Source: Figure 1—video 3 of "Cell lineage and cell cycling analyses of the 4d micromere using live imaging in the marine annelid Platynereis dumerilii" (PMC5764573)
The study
The authors build a live cell cycle reporter for the marine annelid Platynereis dumerilii and use it with long confocal time-lapses to follow cell lineages and cycling in embryos and larvae.

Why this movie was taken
It is part of testing the reporter, here in cells that form the prototroch, a band of multiciliated cells of the swimming larva. A live embryo was injected with three mRNAs at the one-cell stage. HistoneH2A-mCherry (red) marks all nuclei. mVenus fused to a Cdt1 fragment (green, nuclear) is designed to be degraded during part of the cell cycle, so its level changes with cycle phase. EGFP-caax marks cell membranes, also green, because mVenus and EGFP share one channel; nuclei with both red and green look orange to yellow. Imaged every 10 min for about 6 h; the printed clock appears to be hours:minutes. An opening frame carries a drawn sphere with an axis and the letters A, P, L and R (probably anterior, posterior, left, right). Starting age and scale are not given.

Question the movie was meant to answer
How do the cells that form the prototroch divide, and how does the reporter signal in their nuclei behave over time compared with other cells?

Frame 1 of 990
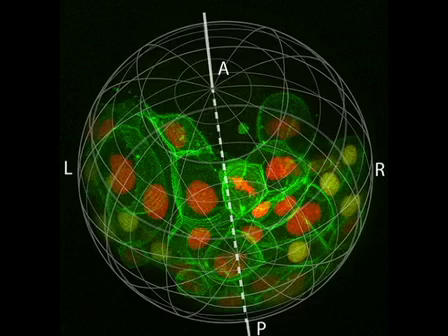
This is a live *Platynereis* embryo built by spiral cleavage, a stereotyped division program that gives each cell a predictable fate. Trochoblasts in the equatorial region form the prototroch, the ciliated belt that drives larval swimming. In spiralians, these cells typically divide a few times, then leave the cycle and grow motile cilia, while neighbours keep dividing. HistoneH2A-mCherry marks chromatin and EGFP-caax outlines cells. The mVenus-Cdt1 fragment reports the balance of synthesis and destruction: in other systems, Cdt1-based reporters are destroyed around S phase, when Cdt1 must be removed to prevent DNA re-replication. A cell that stops cycling could therefore keep the signal, and the movie can test this.

The embryo is now cycling asynchronously. One cell near the midline is in mitosis, probably metaphase: its chromatin is condensed into an irregular plate, oblique to the anterior–posterior axis. Most large neighbours have smooth, intact interphase nuclei dominated by mCherry, so they hold little mVenus-Cdt1. Several round nuclei toward both flanks carry clearly more mVenus relative to histone. Their scattered, roughly equatorial position makes them plausible trochoblasts, but a single frame cannot distinguish cell-cycle exit from a passing reporter-high phase or uneven mRNA inheritance.

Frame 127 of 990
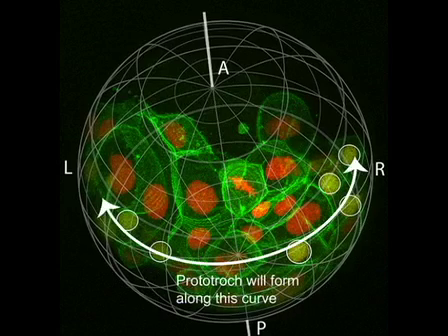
The embryo has not moved on biologically: the midline cell holds the same metaphase plate and every nucleus keeps its shape and reporter level, so this is one held moment and says nothing about how fast cells cycle.

The authors now identify six of the mVenus-rich nuclei as prototroch cells, which supports the earlier trochoblast guess. They sit in two groups, two left and four right, along the arc where the ciliated belt will form. In other spiralians, trochoblasts arise as separate clusters in the embryonic quadrants that later join into a ring; the midline gap here may reflect that origin.

High mVenus-Cdt1 on both flanks, beside mCherry-dominated neighbours, suggests a shared cell-cycle state and makes chance mRNA inheritance less likely. These cells are probably outside S phase, when Cdt1 reporters are typically destroyed, but whether they are pausing or have left the cycle awaits later time points.

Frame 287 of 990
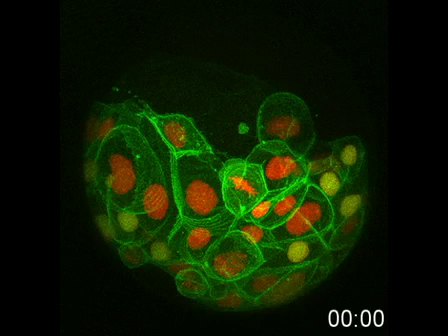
The embryo is still at time zero, with the same midline metaphase and unchanged reporter levels. What is new is the identity of one cell: the authors mark a large, rounded cell in the gap between the left and right prototroch groups as a precursor that will divide and join the belt. That refines my reading of the gap: whatever its quadrant origin, it holds a cell that has yet to finish dividing.

This precursor differs from the marked prototroch cells: its nucleus is large and mCherry-dominated, with little mVenus-Cdt1, while theirs are smaller and mVenus-rich. Its low reporter fits a cell still in the cycle, probably in S phase or later. Its mottled chromatin and rounded outline could mean that mitosis is near, though one time point cannot establish this.

It offers an internal test: if high mVenus-Cdt1 accompanies a long post-division pause or exit, its daughters should gain the signal and keep it.

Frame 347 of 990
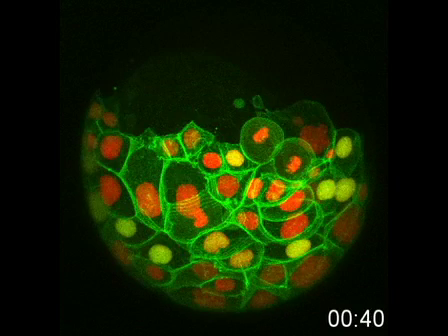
The marked precursor has completed mitosis, and its division adds two cells to the gap in the prototroch. It rounded up with condensed chromosomes in a ring by 00:10, then held two separate daughters by 00:20. Their nuclei are still lobed, as often happens while the envelope re-forms around decondensing chromatin. Their mVenus-to-histone ratio climbs from about 0.6–0.7 at 00:20 to 0.8 at 00:40, while most neighbouring interphase nuclei stay near 0.3–0.4. This is the gain I predicted, but it is not yet diagnostic: in the companion early-embryo movie, a nucleus re-forming after mitosis also carries mVenus and loses most of it within about 8 minutes. Whether it lasts is the test.

The six identified prototroch cells did not divide. Their mVenus and histone signals brightened together, leaving the ratio almost unchanged, so they hold the reporter without any sign of S-phase destruction.

Around them, several cells divided. A large cell left of the midline split unequally, a hallmark of spiral cleavage. The midline metaphase cell apparently produced two unlike sisters: the smaller stays mVenus-rich, while the other becomes mCherry-dominated between 00:20 and 00:30, probably entering S phase sooner. So high mVenus is not exclusive to prototroch cells; persistence will be the telling feature.

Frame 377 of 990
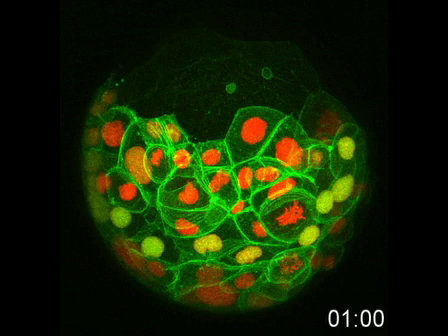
The system now separates a passing mVenus-Cdt1 peak from lasting retention. The mVenus-rich midline cell, which I had described as staying high, kept its signal through 00:50 but is mCherry-dominated by 01:00. Loss within one 10-minute interval suggests active proteolysis at S-phase onset, as with other Cdt1 reporters, so this cell paused briefly and re-entered the cycle.

The prototroch cells behave differently: the six identified nuclei remain mVenus-rich without dividing. The precursor's two daughters keep gaining mVenus relative to histone as they move apart, supporting the prediction that they join this state.

Neighbouring cells keep cycling. Two rounded cells with compact chromatin already hold large, smooth, mCherry-dominated nuclei, so any G1 was probably too short for visible mVenus build-up. A small central cell formed a metaphase plate at 00:50 and apparently separated its chromatids by 01:00. A large mCherry-dominated cell beside the right prototroch group has rounded into prometaphase.

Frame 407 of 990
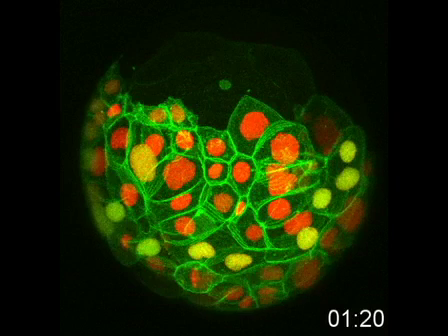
The precursor's two daughters are entering the same reporter-high state as the identified prototroch cells. An hour after they were first seen as separate cells, neither has divided or lost signal, and their mVenus-to-histone ratio is still rising, from below 1 at 00:40 to just above 1, toward that of the six. This supports continued Cdt1-fragment accumulation without S-phase destruction. It does not say which gap phase they are in: a PCNA-targeted Cdt1 reporter in other cells disappears at the start of S phase and returns in G2 [PMC11564245], and in the companion early-embryo movie mVenus also rises before mitosis. A long G1 or G2 therefore remains possible alongside cell-cycle exit.

Neighbouring cells keep dividing. The large prometaphase cell beside the right prototroch group has become two mCherry-dominated daughters by 01:10, whose nuclei round up by 01:20. Two adjoining small central cells, probably sisters, have compact chromatin in rounded cells at 01:10 and open interphase nuclei ten minutes later. Posterior to the belt, another cell has rounded up with a metaphase-like plate.

One very large nucleus left of the midline also gains mVenus, probably marking a gap phase outside the identified prototroch. Persistence of the reporter therefore remains more informative than brightness alone.

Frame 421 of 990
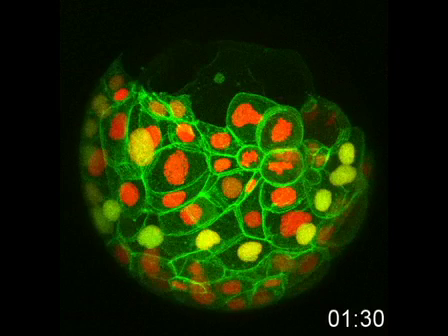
A wave of mitotic entry sweeps through the cells anterior to the belt, while the prototroch cells stay in interphase. Two large neighbours right of the midline have gone from broad interphase nuclei to compact chromosomes inside rounded cells, one already with a metaphase-like plate. A small central cell beside them has rounded up with ragged, prometaphase-like chromatin. Left of the midline, a large cell has rounded while its nucleus has become oval and grainy, probably prophase. Rounding most likely reflects a stiffening actomyosin cortex that makes room for the spindle.

All these cells entered mitosis mCherry-dominated, consistent with the Cdt1 fragment having been destroyed in S phase and not yet rebuilt. Their near-synchrony probably reflects related lineages with similar cycle lengths.

The precursor's two daughters are now almost as mVenus-rich as the six identified cells and remain undivided. Posterior to the belt, the metaphase cell no longer shows its plate and has probably divided.

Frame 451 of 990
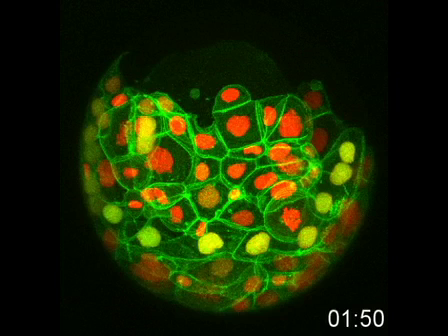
The mitotic wave anterior to the belt has run through division, and each mitosis takes only about 20 minutes. The rounded cells right of the midline and the small central cell have separated their chromosomes by 01:40, and interphase nuclei fill their flattened daughters by 01:50. Several sister pairs are unequal. The most anterior cell buds off a small daughter, and a cell just anterior to the belt goes from a metaphase plate to one larger and one smaller nucleus, probably because the spindle sat off-centre. The large left cell passes from condensed chromosomes to a re-forming nucleus. The new daughters remain mostly mCherry-dominated, consistent with little or no G1.

A second round is starting: the large cell touching the right prototroch group is in prometaphase. If it is one of the sisters seen at 01:10, its cycle lasts only about 50 minutes.

All eight belt cells, including the precursor's daughters, stay undivided and mVenus-rich, so the daughters have now outlasted a cycle of that length. One right belt cell also begins to change its surface: at 01:40 EGFP-caax picks out a cluster of short, parallel rods beside its nucleus, and by 01:50 the cluster is brighter. These are probably nascent cilia or microvilli, an early hint that differentiation follows the halt in division.

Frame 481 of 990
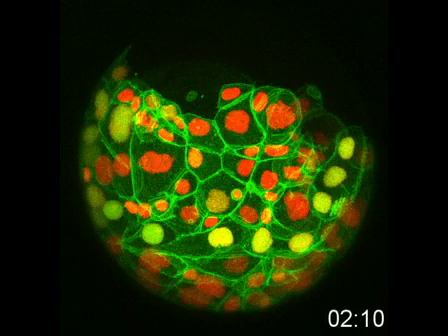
The cell touching the right prototroch group divides unequally, as the belt cells beside it stay in interphase. From prometaphase it yields one large and one small nucleus by 02:00. By 02:10 the large daughter is broad and mCherry-dominated, while the small one holds relatively more mVenus-Cdt1. Probably the smaller sister spends longer in G1, so division size and cycle timing may be linked.

Other small anterior cells round up with plate-like chromosomes at 02:00 and hold interphase nuclei ten minutes later; one beside the right group apparently also split unequally. A large anterior cell right of the midline now has grainy chromatin in a rounded outline, suggesting prophase. Posterior to the belt, one nucleus loses much of its mVenus without dividing, as expected at S-phase onset.

All eight belt nuclei keep their mVenus. The precursor's daughters are now 110 minutes past separation, roughly two of the fastest neighbouring cycles, which strengthens prolonged arrest over brief G1 but does not prove permanent exit.

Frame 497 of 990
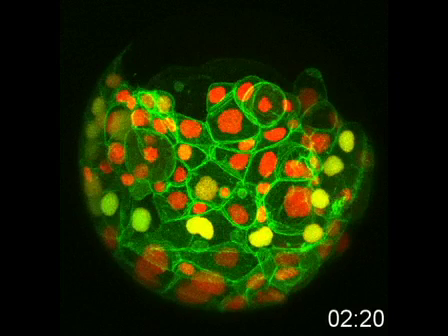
Another burst of mitotic entry begins anterior to the belt, and it separates cycling cells from belt cells more sharply. The large cell left of the midline had a broad, lobed nucleus at 02:10; by 02:20 it is rounded, with its chromosomes gathered into a compact, ragged mass, so it reached prometaphase or metaphase within one interval. The anterior cell right of the midline does the same, confirming the suspected prophase. Both condensed while mCherry-dominated. In the companion early-embryo movie, the reporter climbs again over about half an hour before a cell divides, so these fast cycles probably leave too little G2 for a visible rebuild after S phase.

All eight belt nuclei remain undivided and mVenus-rich, two hours after the precursor's daughters first appeared. In those two daughters both signals now saturate the display, so only retention, not further gain, can be read. One nucleus near the midline has become bean-shaped, but it stays large and smooth without condensed chromosomes, so this is not mitosis. Its spacing from the next belt nucleus toward the right has widened; probably the belt cells are changing shape or moving their nuclei, although a slight turn of the embryo may contribute.

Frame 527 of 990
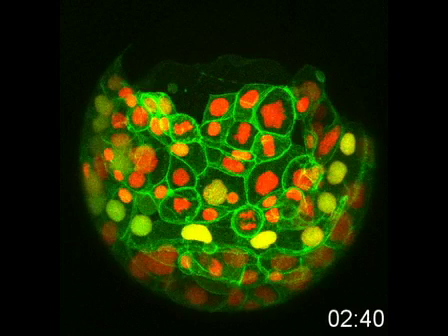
Mitosis now spreads right up to the anterior edge of the belt while the belt cells stay out of it. The cell wedged between the two central belt cells rounds up with grainy chromatin by 02:30 and by 02:40 is in anaphase, its two chromatid sets separating along the anterior–posterior axis. Since direct contact with dividing neighbours does not bring the belt cells into mitosis, their arrest is probably set within their own lineage.

The large cell touching the right prototroch group goes from ragged, spread chromosomes to apparently unequal daughters, and another large anterior cell passes from probable prophase to anaphase in ten minutes. Two cells left of the midline have newly rounded with condensed chromosomes.

All eight belt nuclei keep their mVenus, the precursor's daughters now 140 minutes after separation. The bean-shaped nucleus has become smooth and elongated along the belt, probably because its cell is stretching. A lobed central nucleus outside the belt also gains mVenus, so it is worth following as another possible pause.

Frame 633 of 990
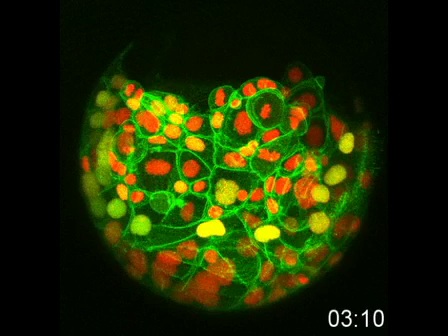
The prototroch cells are now building cilia, so their long mVenus-rich state leads into differentiation. The rod-like EGFP-caax patch first seen beside one right belt nucleus at 01:40 has stretched along the belt. By 03:00 the authors mark cilia starting to grow along the right flank, where fine, bristly membrane lies outside several belt nuclei; by 03:10 faint streaks extend beyond the embryo's edge. In other multiciliated cells, cycle exit precedes production of many centrioles, which dock at the surface as basal bodies. The same order here favours terminal exit over a pause in a gap phase, although basal bodies are not visible.

All eight belt nuclei remain undivided and mVenus-rich, the precursor's daughters now 170 minutes after separation. The two central belt nuclei have drawn closer while the left pair barely moves, through cell rearrangement or a slight turn of the embryo.

Anterior cells keep cycling: a large left cell reaches anaphase at 03:00, and a large anterior cell on the right rounds up with compact chromosomes by 03:10. The lobed central nucleus stays mVenus-rich, so sustained signal is not unique to the belt.

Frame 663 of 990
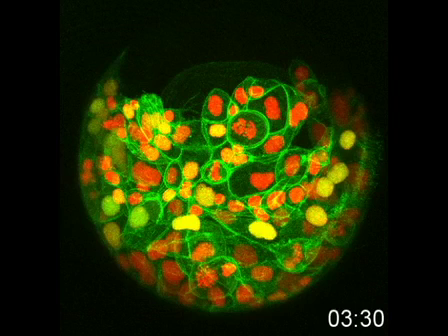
The prototroch cells keep extending cilia on the right flank, where EGFP-caax now shows a denser fringe beyond the embryo's edge. All eight belt nuclei remain undivided and mVenus-rich; the precursor's daughters are now 190 minutes past separation. In the ciliating right group, however, mVenus relative to histone has slipped from about 1.1–1.4 at 01:30 to about 1.0, while cycling neighbours stay near 0.3. The reporter is retained but no longer accumulating faster than it is lost, perhaps because the injected mRNA is fading. The precursor's two daughters have moved apart, the left one approaching the left prototroch pair. The cells may be rearranging, but the posterior tissue has shifted too, so embryo rotation probably contributes.

Anterior cells keep cycling. The rounded metaphase cell on the right has apparently divided by 03:20, and by 03:30 its large mCherry-dominated neighbour has rounded, with chromosomes in separate clumps as in prometaphase. A small central cell forms a metaphase plate, while a posterior cell shows ragged, condensing chromatin.

The lobed central nucleus stays mVenus-rich and uncondensed. A cluster of small anterior left nuclei also keeps its mVenus beside a tuft of fine membrane, possibly a second differentiating population, though the tuft's identity is uncertain.

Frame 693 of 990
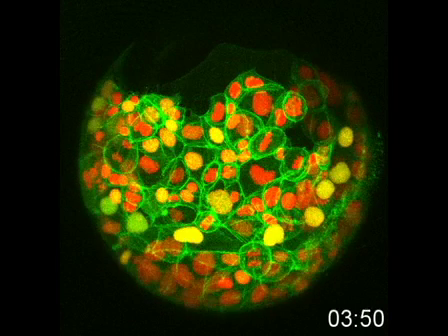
Cycling cells now divide on both sides of the belt while the prototroch cells between them stay in interphase. All eight belt nuclei remain smooth and mVenus-rich; the precursor's daughters are 210 minutes past separation. One of them goes from an oblique oval to a rounder nucleus without condensing, probably because its cell is changing shape.

Anteriorly, the large prometaphase cell has divided by 03:40, leaving a small daughter nucleus with more mVenus relative to histone and a larger one with less. This again suggests a longer G1 in the smaller sister. The central metaphase cell gives two daughters, and an interphase neighbour on the right reaches a metaphase plate within ten minutes. Just posterior to the belt, a rounded cell is in anaphase by 03:50.

The lobed central nucleus keeps its mVenus and stays broad, without condensing. Its persistence without mitosis fits a long gap phase or differentiation.

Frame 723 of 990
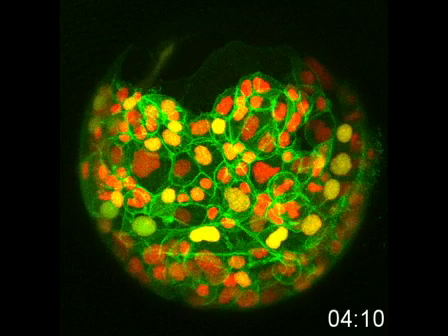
The belt cells stay out of division but keep changing shape, while their neighbours move through mitosis at undiminished speed. All eight belt nuclei remain mVenus-rich without condensing; the precursor's daughters are now 230 minutes past separation. The two central belt nuclei have moved closer again, and the right one goes from round to an oblique, elongated form. Probably the belt cells are still stretching or rearranging, although neighbouring nuclei also shift, so embryo rotation may contribute.

Anteriorly, a large right-hand cell goes from a broad nucleus to a metaphase plate by 04:00, then apparently gives separate daughters by 04:10. The earlier metaphase cell nearby has also divided. On the left, a compact nucleus swells rapidly yet stays mCherry-dominated, which fits S phase with little G1. Beside the right belt group, a rounded cell reaches metaphase; posteriorly, the anaphase cell has finished dividing.

The central non-belt nucleus also keeps its mVenus, so the reporter marks a prolonged cell-cycle state rather than prototroch identity.

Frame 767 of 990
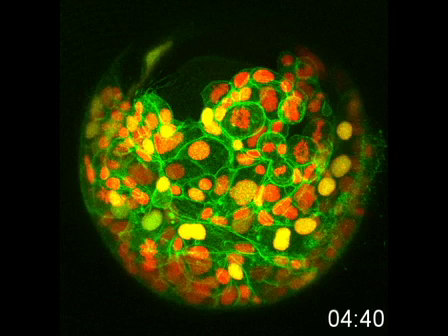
The prototroch cells stay out of another mitotic wave among the anterior cells. Right of the midline, a large cell has an intact nucleus until 04:30 but holds ragged, condensed chromosomes by 04:40. Several neighbours are rounded too, some with plate-like chromatin, and a posterior left cell has condensed chromosomes. The earlier metaphase cell beside the right belt group has apparently divided.

All eight belt nuclei remain mVenus-rich, the precursor's daughters now 260 minutes past separation. The right central nucleus alternates between oblique and upright, while the spacing of the central pair narrows and then widens. Reversible cell deformation or small embryo rotations fit this better than progressive stretching.

Fine filaments now fan out from the anterior left tuft, above small nuclei that include mVenus-rich ones. They look like cilia and may belong to a forming apical organ, whose tuft cells are among the first apical-plate cells to differentiate in Platynereis [PMC3939940]. The fit is imperfect: the tuft stands to the left of the pole marked at the start, and published staging has an apical tuft by the end of the protrochophore stage, about 24 hours after fertilization [PMC3027123]. The large central non-belt nucleus also keeps its mVenus, without condensing.

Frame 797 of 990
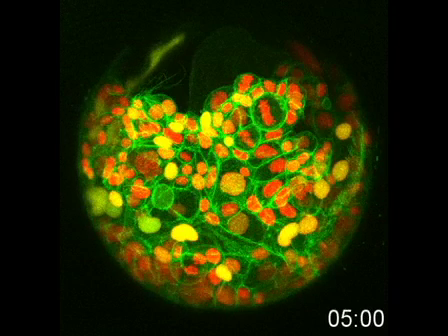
The anterior mitotic wave finishes and another begins, while the prototroch cells stay in interphase. The rounded cells on the right have given way to flatter cells with interphase nuclei by 04:50. Left of the midline, a cell goes from an intact nucleus to a metaphase plate to two apparent small daughters, roughly one step per ten minutes. A large anterior cell on the right keeps a smooth mCherry-dominated nucleus until 04:50, then rounds up with a full metaphase plate by 05:00.

All eight belt nuclei keep their mVenus, the precursor's daughters now 280 minutes after separation. The right central nucleus turns oblique and meets its right neighbour as the central pair spreads, so belt nuclei remain mobile within their arrested cells or shift with the tissue.

The anterior clusters flanking the notch draw together as small nuclei appear at its base, probably through epithelial rearrangement with some rotation. The tuft's filaments now look longer and curved, as flexible cilia would. The large central non-belt nucleus remains mVenus-rich and uncondensed.

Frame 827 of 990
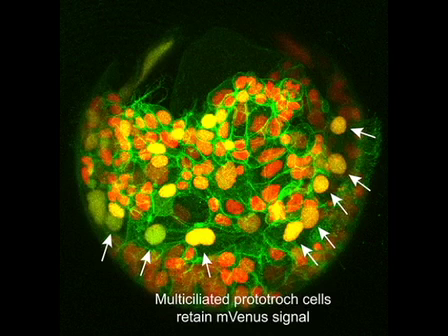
The prototroch cells have now paired a lasting, non-dividing, mVenus-positive state with multiciliation. The authors mark all eight belt cells as multiciliated and mVenus-retaining, and the right-hand fringe of membrane projects further beyond the embryo. Retention is not constancy: in the right group mVenus relative to histone is now about 0.8, down from about 1.2–1.3 at 01:30, though still well above cycling nuclei. Fading mRNA supply could explain a slow decline, whereas S-phase entry in this movie clears the signal within ten minutes. The precursor's daughters have stayed undivided for about five hours, several times the fastest neighbouring cycles. This strongly favours terminal exit: without S phase, the Cdt1 fragment probably escapes replication-linked destruction. Permanence still cannot be proven here. The central belt nucleus becomes longer and notched but stays smooth, so this is deformation, not mitosis.

Cycling cells show the contrast. The large anterior metaphase cell has divided by 05:10, while its smaller neighbour still holds a plate; that plate is gone in the next image. A posterior mVenus-rich nucleus apparently gives way to mCherry-dominated signal at its position, consistent with S-phase entry, although focus shift could contribute. The large central non-belt nucleus keeps its mVenus but looks more irregular, so its fate remains open.

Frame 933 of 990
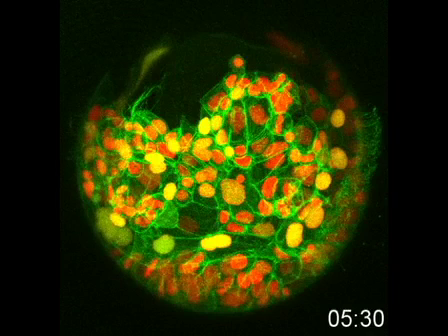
The prototroch cells remain in their mVenus-high, non-dividing state while the tissue around them shifts. All eight belt nuclei are smooth and uncondensed at 05:30, and the precursor's daughters are now 310 minutes past separation. The notched central nucleus has become narrower and straighter along the belt, so its notch was a deformation and not the start of division, perhaps from squeezing by neighbours or cytoskeletal pull.

The left and central belt nuclei moved rightward with the non-belt cells beside them, while the right group barely moved; this fits slight embryo rotation plus local deformation better than active migration of belt cells.

The right flank keeps its dense ciliary fringe. The anterior left tuft has gathered into a bundle, as flexible or moving cilia could, though ten-minute sampling cannot show beating.

No new metaphase plate stands out among the anterior cells, probably a lull between waves. The large central non-belt nucleus stays mVenus-rich and has regained a smoother outline, so its irregularity did not signal mitotic entry.

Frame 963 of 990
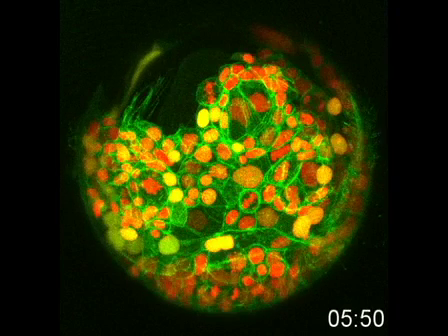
The prototroch cells stay out of the cycle as a new mitotic round ends the anterior lull. Left of the midline, a large cell goes from a broad nucleus to ragged, condensed chromosomes in a rounded outline. Beside the notch, another goes from an intact nucleus through grainy chromatin to compact clumps by 05:50. A rounded cell just anterior to the belt shows separated chromatin bars, probably anaphase. On the right, a cell condenses at 05:40 and its rounded profile is gone ten minutes later, probably after dividing.

All eight belt nuclei keep their mVenus, the precursor's daughters now 330 minutes past separation. The central one is notched again without condensing, so its deformation is reversible. Left belt nuclei shift posteriorly and right ones anteriorly, as whole-embryo rotation would produce.

The anterior tuft spreads into separate filaments again, so its bundling was transient, consistent with flexible or moving cilia. The large central non-belt nucleus becomes a smooth, broad oval and stays mVenus-rich, still without entering mitosis.

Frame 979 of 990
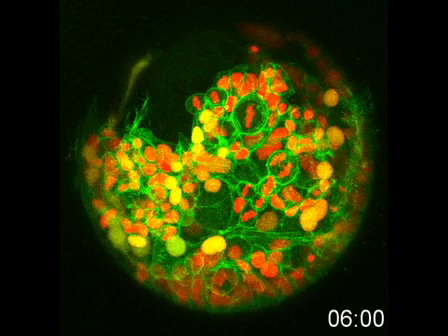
The anterior mitotic round runs through while the prototroch cells stay in interphase. The large cell right of the notch goes from an intact nucleus to a rounded metaphase cell within ten minutes, and a cell between it and the right belt group has reached what looks like early anaphase. The condensed cell beside the notch is replaced by two small rounded cells with parallel chromatin bars, probably sisters in telophase. The anaphase cell near the belt has apparently divided too. Posteriorly, a rounded cell holds a chromosome ring, as in prometaphase viewed along the spindle axis.

All eight belt nuclei still hold mVenus, the precursor's daughters now 340 minutes past separation. The right group has declined furthest, to about 0.7–0.8 relative to histone, a gradual slide without the abrupt loss seen at S-phase entry. The notched nucleus rounds into a compact oval without condensing. Belt nuclei again shift posteriorly on the left and anteriorly on the right, as rotation would produce, but the central non-belt cells shift toward the notch, suggesting additional local rearrangement. The large non-belt nucleus becomes elongated and overlapped, so its state is unclear. The tuft bundles again, consistent with flexible or moving cilia.

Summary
The embryo runs two programs side by side: most cells cycle quickly, while prototroch cells stop dividing and differentiate. At 00:00 six prototroch cells were already mVenus-Cdt1-rich, in two flanking groups. Between them a large, mCherry-dominated precursor entered mitosis by 00:10 and had two daughters by 00:20. These gained mVenus over the next hour and joined the belt. None of the eight marked cells visibly divided again through 06:00. From 01:40 one right belt cell carried a patch of parallel, rod-like membrane, probably nascent cilia or microvilli; cilia were marked along the right flank from 03:00 and became a dense fringe, so differentiation began while the cells stayed out of mitosis.

Anterior cells meanwhile divided in repeated waves, with mitosis taking about 20 minutes and the fastest cycles perhaps 50. The large ones entered mitosis with little mVenus. One midline cell lost its signal between 00:50 and 01:00, consistent with destruction at S-phase onset. Belt cells probably keep the Cdt1 fragment because they do not enter S phase, although their signal declines slowly. Belt nuclei also deformed reversibly, partly confounded by embryo rotation.

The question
The movie answers the reporter question clearly and the division question partly. One precursor makes its last observed division at 00:10–00:20 (between frames 287 and 347), yielding two daughters that become and stay mVenus-rich (frames 407, 527 and 767). The other six were already undivided at the start, so their final divisions are not seen. Cycling cells lose the signal or stay mCherry-dominated (frames 377–451), whereas all eight belt cells retain it through multiciliation (frames 633 and 827). Nearly six hours without division strongly favours terminal exit, but permanence and absence of DNA synthesis are not shown. High mVenus does not name one gap phase: in the companion early-embryo movie the reporter is lost soon after mitosis and climbs again before the next one, as a PCNA-targeted Cdt1 reporter does in other cells, returning in G2 [PMC11564245]. Arrest in G1/G0 or in G2 therefore cannot be told apart. High mVenus also occurs outside the belt, so it does not identify prototroch cells.

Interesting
1. After some unequal divisions (02:10, 03:40), the smaller sister holds relatively more mVenus, perhaps because it has a longer G1. The companion movie shows a matching pair: the larger sister clears mVenus within about 10 minutes and divides again, while the smaller keeps it for at least 40 minutes. Confidence is moderate, since pairs are few and dilution or focus could contribute. Track many sister pairs, with EdU pulses to time S phase.

2. A large central non-belt nucleus gained mVenus slowly from about 01:20 to 03:10 (ratio to histone 0.5 to nearly 1), then slipped to about 0.7 by 05:00, with no visible mitosis. It may have exited or sit in a long G2. mVenus-rich nuclei also lie beneath the anterior tuft, possibly an apical organ, although it stands left of the pole marked at the start. Retention is fairly certain; identity is not, and overlap obscures the central nucleus at the end. Lineage tracing, acetylated-tubulin staining and cell-type markers would help.

3. The right belt nuclei shift from mVenus-dominated (ratio 1.15–1.34 at 01:20) to histone-dominated (0.67–0.82 at 06:00); mVenus dims in the outermost nuclei and histone brightens. A left belt nucleus falls from 1.7 to 1.4, and the two precursor daughters are saturated for most of the movie, so their early decline is hidden. Cycling nuclei still enter mitosis near 0.3, so this is not a general channel drift. Fading mRNA supply, bleaching, slow Cdt1 turnover or late DNA synthesis could explain it; the gradual course argues against an ordinary S-phase loss, which takes one interval. Compare EdU, DNA content and a non-degradable mVenus control.

